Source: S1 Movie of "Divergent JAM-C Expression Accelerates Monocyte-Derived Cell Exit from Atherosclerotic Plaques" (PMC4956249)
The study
The authors examine how the endothelial junction protein JAM-C affects monocyte traffic across blood vessel walls, using human cells in a flow chamber and a mouse model of atherosclerosis.

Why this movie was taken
It illustrates the flow assay and how a single monocyte's position is read. Primary human blood monocytes are perfused for about 5 min, then wash buffer, over a monolayer of human umbilical vein endothelial cells (HUVEC) activated for 4 h with TNF-alpha, at 37°C and low shear (0.05 Pa). Any JAM-C treatment in this clip is not stated. Single panel, phase contrast (20x objective), no fluorescence. In this assay phase-grey is read as on top of the endothelium (luminal) and phase-black as beneath it (abluminal). Intermittent red (luminal) or green (abluminal) highlights were added by the authors. The printed clock runs from 0.00 to 19.50 mins. The methods say one image per 30 s, but 79 frames would mean about 15 s each, so the interval is unsure. No scale bar is given.

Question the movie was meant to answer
Where does a monocyte captured from flow lie relative to the endothelial layer over time, and does its phase appearance change?

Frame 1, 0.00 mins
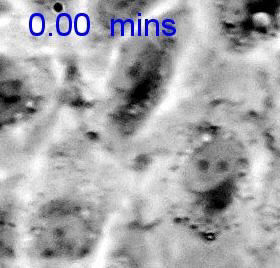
The system is a cultured vessel wall: a confluent sheet of human umbilical vein endothelial cells, inflamed by 4 h of TNF-alpha and about to meet flowing monocytes. In other work, TNF-alpha makes these cells display E-selectin, VCAM-1 and ICAM-1 and present chemokines, so monocytes are captured, activate their integrins, spread and crawl, then squeeze through, usually at cell-cell junctions, where JAM-C is one of the adhesion proteins. The low shear here favours capture. The assay asks on which side of the sheet a captured monocyte lies, and whether it stays there, since monocytes can also cross back.

At time zero the endothelium appears continuous and well spread. Its large, flat cells show smooth oval nuclei, one with two clear nucleoli, surrounded by granules and vesicles, and I see no obvious gap. The dark mass against that nucleus is probably thick, organelle-rich perinuclear cytoplasm, although a monocyte already underneath cannot be excluded from one frame; darkness alone does not prove an abluminal cell. I cannot identify a definite monocyte on the central cells. The bright rounded body in the dark cluster at the upper edge could be a leukocyte, a vacuole or a dying cell. The sheet therefore looks ready, with no capture or crossing yet shown.

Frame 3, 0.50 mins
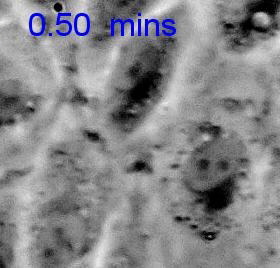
The endothelial sheet holds its position while its edges stay active, and no monocyte has clearly landed. Nuclei, nucleoli and the beaded perinuclear granules keep their places, so the cells are firmly anchored. The small patches between cells, by contrast, remodel within 15 s: the one beside the two-nucleolus cell goes from a faint spot to a dark, irregular body and then a three-pointed one without travelling, and thin arcs nearby appear and fade. This speed and the lack of net movement fit actin-driven ruffles folding up at endothelial margins, probably part of ordinary junction upkeep, with TNF-alpha perhaps adding to it. A monocyte process probing from above or below is possible, but I see no cell body attached to it.

The dark mass against the nucleus also stays put, looking somewhat denser as the whole image darkens. That slightly favours perinuclear cytoplasm, although 30 s is too short to rule out a resting monocyte underneath.

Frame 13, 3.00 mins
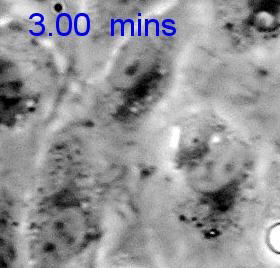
The inflamed endothelium has captured a monocyte, which changes from a rounded, flow-borne cell to a flattened, adherent one in under two minutes. It is absent at 1.00 min. By 1.25 min it sits beside the two-nucleolus cell, phase-bright and thick, with a short process toward that nucleus, and the authors mark it luminal. It then shifts about one of its own diameters in the direction of that process, onto the edge of the nucleus, by 2.50 min; the process is gone by 1.50 min. A second bright, round cell, probably another monocyte, enters from beyond the nucleus at 2.75 min, so flow probably comes from that side and the process may be an upstream tether being shortened. In other work, monocytic cells begin arrest on membrane tethers anchored by alpha4-beta1 integrin to VCAM-1 [PMC3656870].

The monocyte meanwhile spreads and lengthens, losing its brightness as it thins, probably through actin-driven spreading on integrin bonds. By 3.00 min its outline has nearly merged with the endothelium, leaving a grey-dark patch near the nucleus and a bright edge on the opposite side. Part of it may be starting under the endothelial cell, but extreme flattening on top could look similar, so crossing is not yet shown. The older perinuclear mass has not moved, further favouring endothelial cytoplasm.

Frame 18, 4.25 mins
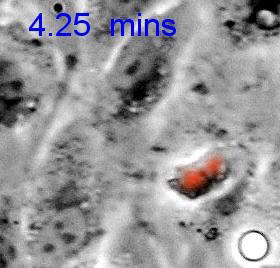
The monocyte stays on the luminal surface and begins to crawl, so the near-merging with the endothelium at 3.00 min was probably extreme flattening rather than the start of crossing. It thickens again and regains a bright margin, then shifts by roughly half a nuclear width across the two-nucleolus cell, covering both nucleoli by 4.25 min. The authors mark it luminal at 3.25 and 4.25 min.

Its advancing side, toward the perinuclear mass, carries a dark crescent while the opposite side stays bright. The crescent probably reflects uneven cell thickness and halo, though a process pushed beneath cannot be ruled out. This crawling likely depends on actin protrusion and cycling integrin bonds to ICAM-1; in other work, leukocytes crawl this way while seeking an exit site, often a junction.

The second bright cell remains round and creeps over the sheet, moving most in the last 15 s, as expected of a loosely tethered monocyte that has not spread.

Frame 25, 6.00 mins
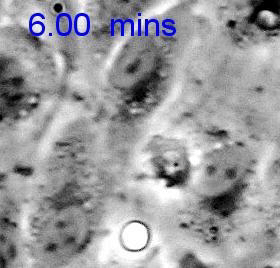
The monocyte is still searching the luminal surface: it stretches, lets go on one side and crawls off the endothelial nucleus without a visible crossing. It first flattens and extends until its dark end meets the perinuclear mass at 5.00 min. It then withdraws that end, pulls its last contact off the nucleus by 5.75 min and gathers into a compact cell beside it, leaving both nucleoli clear. This sequence suggests competing actin protrusions, with myosin contraction and integrin release freeing the losing side. Its bright margin persists, favouring a luminal position, although a small process probing beneath could be hidden in its dark edge.

The crawl toward the perinuclear mass was therefore a temporary excursion. That mass stays behind when the monocyte leaves, again favouring endothelial cytoplasm.

The second cell stays round and travels about four of its diameters in bursts, pausing between 5.00 and 5.75 min before a rapid step. This fits short-lived bonds, probably selectin or VCAM-1, breaking and re-forming under flow.

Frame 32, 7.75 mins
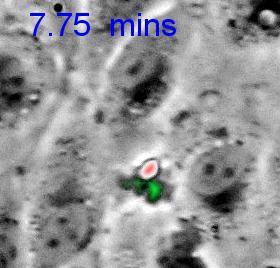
The monocyte is now crossing the endothelium, caught with part of its body on each side. It first crawls further from the two-nucleolus cell, drawing in its thin margins until, by 7.25 min, it is a compact, bright, three-cornered cell, still luminal. At 7.50 min a small dark process appears beside it, which the authors mark abluminal. Fifteen seconds later the bright part has shrunk to a small remnant while the dark part has enlarged and become lobed, joined at a narrow waist. This reciprocal change is stronger evidence for transfer than darkness alone. Actin probably drives the leading process beneath while myosin squeezes the rear through the gap. The exit lies between nuclei, fitting a junction, but no border is visible, so a route through one cell remains possible.

The second cell never spreads and leaves the field after 7.00 min. A dark, irregular body advancing from the lower edge may be another monocyte already beneath the sheet.

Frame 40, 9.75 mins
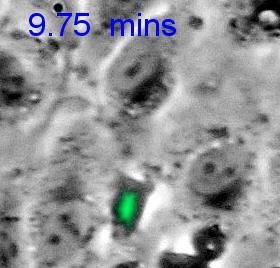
The monocyte completes its crossing and begins migrating beneath the endothelium. Most of its visible luminal part disappears by 8.00 min, but a small knob stays at the same spot until 9.00 min and is gone by 9.50 min, about two minutes after the first dark process appeared. The fixed knob marks the exit pore. Its slow release probably reflects rear adhesions that myosin contraction must detach after the bulk has passed.

Beneath the sheet, the phase-dark body first fans out sideways, then divides into two lobes and by 9.00 min withdraws one into the main mass. This suggests competing actin protrusions exploring the space until one direction wins. By 9.75 min the cell is elongated and has moved clear of the pore, where no gap remains visible, so the endothelium has probably resealed.

The dark body at the lower edge draws back, then a lobed dark body appears beside it, perhaps another abluminal monocyte; its origin is unclear.

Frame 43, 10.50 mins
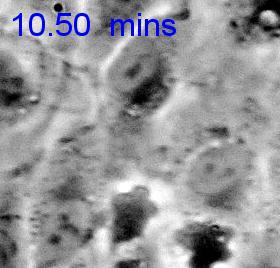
The monocyte stays beneath the endothelium but now moves little, probing several directions without choosing one. The authors mark it abluminal at 9.75 and 10.00 min, and it remains phase-dark afterwards with no bright luminal part returning, so reverse crossing is not seen. From 10.25 min its thick, dark core settles slightly away from the old exit pore, while thinner, greyer lobes form at the pore-facing end and toward the two-nucleolus cell. They are probably actin-driven protrusions, though the small rounded one could be a pressure-driven bleb.

The neighbouring lobed dark cell reshapes faster: the flat dark body beside it withdraws or merges with it by 10.25 min, and by 10.50 min it spreads a thin margin toward the first monocyte. One motile abluminal cell could explain both bodies.

At 10.50 min the two-nucleolus nucleus and its perinuclear mass fade together, while the other nucleus does not. The endothelial cell may have been lifted or reshaped by its neighbours, but a local focus or halo effect is possible.

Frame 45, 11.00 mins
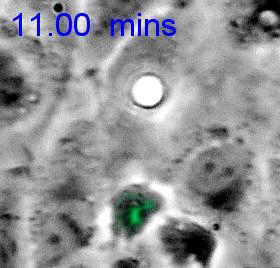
The monocyte stays beneath the endothelium and now favours one direction. The authors mark it abluminal again at 11.00 min. Its lobe toward the two-nucleolus cell grows into a blunt corner by 10.75 min, while the rounded lobe facing the old pore is absorbed and the opposite end draws in slightly. Actin probably drives the winning side, though the cell body has barely moved.

The neighbouring dark cell advances toward it with a broad front, leaving only a thin gap. As its other edge withdraws, a small dark dot is uncovered. This is most likely an endothelial granule, since a granule has lain there near the two-nucleolus nucleus since the start and still showed as a small ring over the dark body at 10.50 and 10.75 min, as expected if the cell lies beneath that endothelial cytoplasm.

On the luminal side, a round, bright cell appears by 10.75 min, and one lies over the other endothelial nucleus at 11.00 min. If it is the same monocyte, moving nearly three diameters in 15 s fits rolling on brief bonds rather than firm arrest. The endothelial detail beneath it is masked, and the two-nucleolus nucleus has already recovered, so its earlier fading was probably optical rather than lifting or reshaping.

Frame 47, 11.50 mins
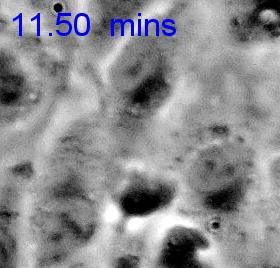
The monocyte turns its preferred protrusion into a short step beneath the endothelium, toward the two-nucleolus cell. Its blunt corner sharpens by 11.25 min and extends further by 11.50 min. Over the same 30 s, the end near the neighbouring dark cell draws in even further, leaving an elongated, dense body with a thin grey lobe on the opposite flank. This fits actin pushing the front while myosin contracts and frees the rear. The cell stays phase-dark; the bright spots beside its withdrawn edge are probably halo, although a luminal process cannot be excluded, so reverse crossing is not shown.

The neighbouring cell reverses its advance, narrows and backs away with a hooked process, reopening the gap. Contact repulsion is possible, but contact was never clear. The dark dot keeps its place as the cell leaves, as an endothelial granule should.

The bright luminal cell is gone by 11.25 min, and the endothelial nucleus and perinuclear mass reappear intact. It therefore never arrested there, as expected of brief bonds breaking under flow.

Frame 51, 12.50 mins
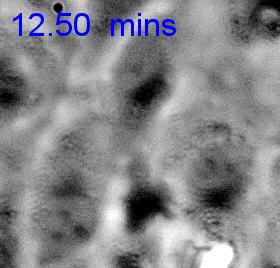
The monocyte stays beneath the endothelium but abandons its step toward the two-nucleolus cell, showing again that its direction there is short-lived. From 11.75 min a thin process grows from its rear, while the advancing tip blunts by 12.00 min, when the authors mark it abluminal. The grey flank lobe lengthens, a short spur appears on the side facing the neighbour by 12.25 min, and by 12.50 min the body has gathered into a compact core, with the rear process now broad. Actin protrusions are probably competing while myosin draws in the losing side.

The neighbouring cell backs off to the field edge, and between 12.00 and 12.25 min most of its dark body is replaced by a very bright body that overlaps its near side. A grey remnant persists where the rest of the dark cell lay, a dark-rimmed margin seems to join it to the bright body, and at 12.50 min a thin process still reaches back into that place. This suggests that the neighbour itself is returning to the luminal side. The field edge cuts the cell and the image is softer from 11.75 min, so a newly captured monocyte over a departing one, or a rounding cell, remains possible.

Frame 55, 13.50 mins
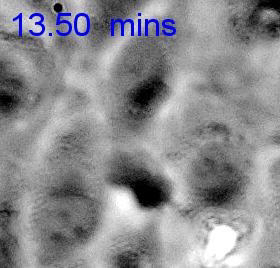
The monocyte remains beneath the endothelium and repolarises, trading the rear process for the lobe on its opposite flank. It first draws in the spur facing its neighbour and narrows into a wedge with a sharp tail, marked abluminal by the authors at 13.00 min. By 13.25 min the tail has shortened and the core has rounded. The grey lobe then thickens and broadens, most in the last 15 s, and the dense core shifts slightly toward it. Actin probably widens this new front while myosin retracts the tail. The bright patch follows the changing concave edge, which favours halo over a luminal process, so reverse crossing is still not shown.

The very bright body stays round, drifts about half a diameter and then nearly stops, with irregular projections or debris at its edge by 13.50 min. It has outlasted the earlier bright luminal visitor, so it is probably a luminal monocyte held by firmer adhesion, although a dying cell and the neighbour's return remain possible.

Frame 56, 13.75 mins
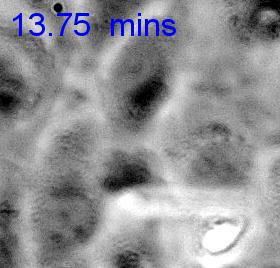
The monocyte commits to the lobe it was building and moves its body into it, a real step beneath the endothelium. Within 15 s the dense core leaves its old place and shifts by just under half an endothelial nuclear width into the former grey lobe, leaving a thin, pointed tail. Actin protrusion was probably followed by myosin contraction that pulled the nucleus and rear forward. The body is now broader and less black, as if spread thinner. It stays phase-dark with no bright part joined to it, so reverse crossing is still not shown.

The very bright cell barely travels but becomes oval, loses most of its irregular fringe and gains a thin curved rim on one side. This could be an adherent luminal monocyte beginning to deform or spread, although a dying cell remains possible. A straight bright band between the two cells is probably optical, perhaps a streak from a passing cell, and it masks the endothelium there, so the shading lost beside the nucleus need not mean reshaping.

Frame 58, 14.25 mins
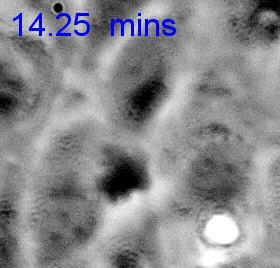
The monocyte stays beneath the endothelium and consolidates after its step, gathering its spread body into a thick, compact mass. The authors mark it abluminal again at 14.00 min, when the thin tail has mostly been drawn in. By 14.25 min the broad grey front has narrowed and darkened, leaving one short point, and the formerly concave rear edge has filled in, with a blunt corner pushing back toward the two-nucleolus cell. Myosin contraction probably gathers the cytoplasm while actin starts a new protrusion, so the commitment to its last direction was brief. The bright patch thins and shifts as that edge reshapes, again favouring halo over a luminal process, and no reverse crossing is seen.

The very bright cell rounds up in place, so its oval shape at 13.75 min was not the start of spreading. It is probably tethered without flattening, although a dying cell remains possible. The endothelial nucleus beside it reappears intact once the bright band vanishes, supporting an optical origin for that band.

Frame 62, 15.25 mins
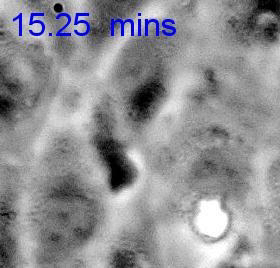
The monocyte stays beneath the endothelium and polarises strongly, extending a long front away from the two-nucleolus nucleus while its body barely advances. The short point lengthens and thickens into a lobe by 14.75 min. A thin grey process then appears ahead of it at 15.00 min and lengthens and darkens by 15.25 min, reaching nearly one endothelial nuclear width beyond the old tip. Thin-then-thicker growth suggests actin leads and cytoplasm follows. The body narrows to a wedge and the corner facing the two-nucleolus nucleus draws in, probably by myosin contraction, so that direction has lost out. The cell remains phase-dark, and the small bright edge follows its contour like halo, so reverse crossing is not shown.

The very bright cell now elongates, drifts slightly and pushes out a blunt projection. This favours an adherent, active luminal monocyte over the passive tether suggested at 14.25 min, although blebbing in a dying cell remains possible. Another bright, round cell appears only at 14.75 min, consistent with brief contact under flow.

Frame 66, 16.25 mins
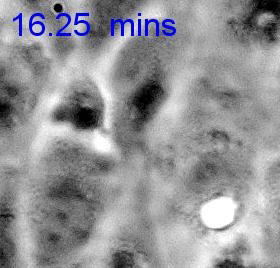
The monocyte turns its long front into a full step away from the two-nucleolus nucleus, moving its core about one endothelial nuclear width in a minute. The front thickens at 15.50 min, and the core then advances into it, leaving a short tail that is gone by 16.00 min. Actin-led extension, cytoplasmic filling and myosin-driven rear release would explain this sequence. The front then widens, and by 16.25 min it is a thin grey dome with a dark core and a side lobe.

The authors mark the cell abluminal at 16.00 min. A small pale ring in its front then, gone 15 s later, could be a vacuole, a bleb or a brief luminal process. Bright bands along its edges condense partly into a patch near the former tail. Halo remains likely, but the start of return through the endothelium is possible; crossing is not shown.

The very bright cell draws in its projection and becomes oval, barely moving, so it remains attached without flattening.

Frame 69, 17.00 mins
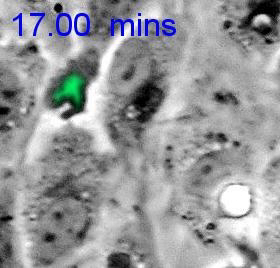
The monocyte keeps migrating beneath the endothelium, away from the two-nucleolus nucleus, by filling its broad front and then extending another. At 16.50 min a cleft opens between that front and the side lobe. By 16.75 min the dense core has moved into the front, leaving the lobe behind as a hook. By 17.00 min the hook has shortened, the core has moved more than half an endothelial nuclear width, and a thin grey process leads. Actin probably extends the front while myosin draws in the losing lobe.

The authors mark the cell abluminal at 17.00 min. The bright patch near the former tail spreads along the endothelial border instead of travelling with the cell, weakening my earlier suggestion of a starting return. The bright cleft is probably halo, though a luminal process cannot be excluded.

The very bright cell briefly becomes pointed, drifts about two-thirds of its diameter and rounds up again, fitting loose attachment without spreading. The endothelial granules and nucleoli become clearer through sharper focus, not new activity.

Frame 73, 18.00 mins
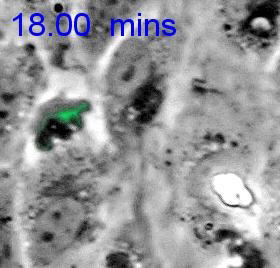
The monocyte reverses beneath the endothelium, giving up the front it had just built. It first absorbs the hook and fills the leading process by 17.25 min. A lobe then grows from the old rear, and the front retracts fastest after 17.50 min. By 18.00 min the cell has moved back roughly two-thirds of an endothelial nuclear width, toward the nearest endothelial nucleus, the one with several nucleoli; its distance from the two-nucleolus nucleus hardly changes. It now has two lobes and a ragged, grey trailing side. Probably the rear became the new actin-driven front while myosin pulled in the old one.

The authors mark one part of it abluminal at 18.00 min, and the cell as a whole stays phase-dark. A tiny pale speck has opened inside the unmarked dark core, perhaps a gap between lobes, a vacuole or a first process pushing upward. The bright zone widens where the cell withdrew, so it may be partly a thin endothelial border, not only halo. No reverse crossing is shown yet.

The very bright cell stretches into an oval with an irregular rim while barely travelling, perhaps starting to spread, though it has rounded up before. Beyond it, a dark, lobed body advances from the field edge by 17.75 min, possibly another abluminal monocyte.

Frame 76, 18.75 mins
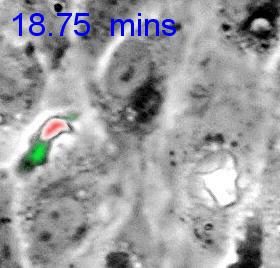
The monocyte begins to cross back toward the lumen, and by 18.75 min it straddles the endothelium. At 18.25 min all three dark lobes are marked abluminal, but the authors mark a small luminal patch in the body between them. That patch grows by 18.50 min and becomes a large, phase-bright bulge by 18.75 min. Meanwhile the lobe nearest the dark perinuclear mass thins to a stalked knob and then a faint remnant, and the middle lobe is almost gone. Bright growth matched by dark loss in one continuous body is better evidence for transfer than halo. Actin protrusion probably opens the way up while myosin squeezes cytoplasm through. The third lobe persists beneath and shifts away, so return is incomplete. The adjoining bright border suggests a junctional route, where JAM-C would act, though neither route nor JAM-C's role is shown.

The very bright cell becomes angular with a thin grey margin, favouring early spreading. The dark body at the field edge withdraws its lobed front and elongates.

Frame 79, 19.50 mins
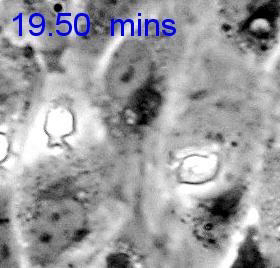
The monocyte completes its return to the luminal surface, so this one cell has crossed the endothelium in both directions. By 19.00 min its body is phase-bright, marked luminal by the authors, with only a short grey tail where the third lobe lay; by 19.25 min no dark part remains. The return takes about a minute, after roughly ten minutes mainly beneath. Actomyosin contraction probably pulled the rear through. The cell then pushes out and withdraws a pointed process and rounds up over a narrow, forked foot, probably its remaining adhesion. In other work, an antibody against JAM-C increases such reverse migration of monocytes [PMC9302484], but this clip cannot show its role.

The very bright cell draws in its angular margin, drifts over the endothelial nucleus and becomes a compact oval, so my reading of early spreading now looks wrong. A dark patch grows beside it as it leaves. The patch lies where the endothelial perinuclear mass lay before this cell and its halo covered it, so it is most likely that cytoplasm uncovered again, not another abluminal monocyte. Another bright, round cell appears at the field edge by 19.00 min and remains, perhaps newly captured.

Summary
TNF-alpha-activated endothelium captures monocytes from flow, and adhesion, actin protrusion and myosin contraction probably drive their spreading and crossing. The HUVEC sheet appeared continuous throughout. One monocyte was captured by 1.25 min, shifted about one cell diameter as its process shortened, flattened, and crawled over the luminal surface until 7.25 min. It pushed a dark process beneath the sheet at 7.50 min and straddled it at 7.75 min. Its last luminal remnant was gone by 9.50 min. It then stayed phase-dark beneath for almost nine minutes, repeatedly building and abandoning fronts. From 18.25 min it crossed back, and it was entirely luminal by 19.25 min, rounded over a forked foot at the end. Other bright cells behaved differently: one crept over the sheet in bursts for more than four minutes without spreading and left, others touched down only briefly, and one seen from 12.25 min stayed attached and drifted slowly without stable spreading. That last cell may be a second monocyte returning from beneath.

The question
The captured monocyte lay above the endothelium, then beneath it, then above again, and its phase appearance changed each time. For this cell the movie answers clearly. It was mostly phase-bright or grey from 1.25 to 7.25 min, mixed from 7.50 to about 9.00 min, dark until 18.00 min, mixed from 18.25 to 18.75 min with a grey tail at 19.00 min, and bright by 19.25 min. The best evidence is the transitional frames (7.50–7.75 and 18.25–18.75 min), where one part shrinks as the joined part grows. Phase is still an indirect depth cue: the cell nearly merged with the endothelium when very flat at 3.00 min, and carried a dark crescent between about 3.25 and 5.00 min while the authors marked it luminal. The clip cannot show how common return is, the route used, or any effect of JAM-C.

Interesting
1. The monocyte returned nearly two endothelial nuclear widths from where it entered. It therefore did not simply back out of its entry pore, and may have sought another permissive junction. I am confident that the sites differ, but not about the route. Live VE-cadherin or PECAM-1 labelling with confocal z-stacks would map both sites.

2. Beneath the sheet, the monocyte repolarised repeatedly, even dropping a well-built front shortly before returning. This could be a search for an exit, or weak guidance and adhesion there. The behaviour is clear; its purpose is a guess. Tracking many cells with a labelled actin reporter, while varying the matrix or chemokine gradient, would test whether reversals predict return.

3. A neighbouring dark cell gave way to a bright body between 12.00 and 12.25 min, with a grey remnant and a thin process seeming to link the two. This could be a second reverse crossing, or coincidental capture. Confidence is moderate at best, because the field edge cuts the cell and the image is soft there. Sparsely dye-labelled monocytes imaged in three dimensions every few seconds would separate these.

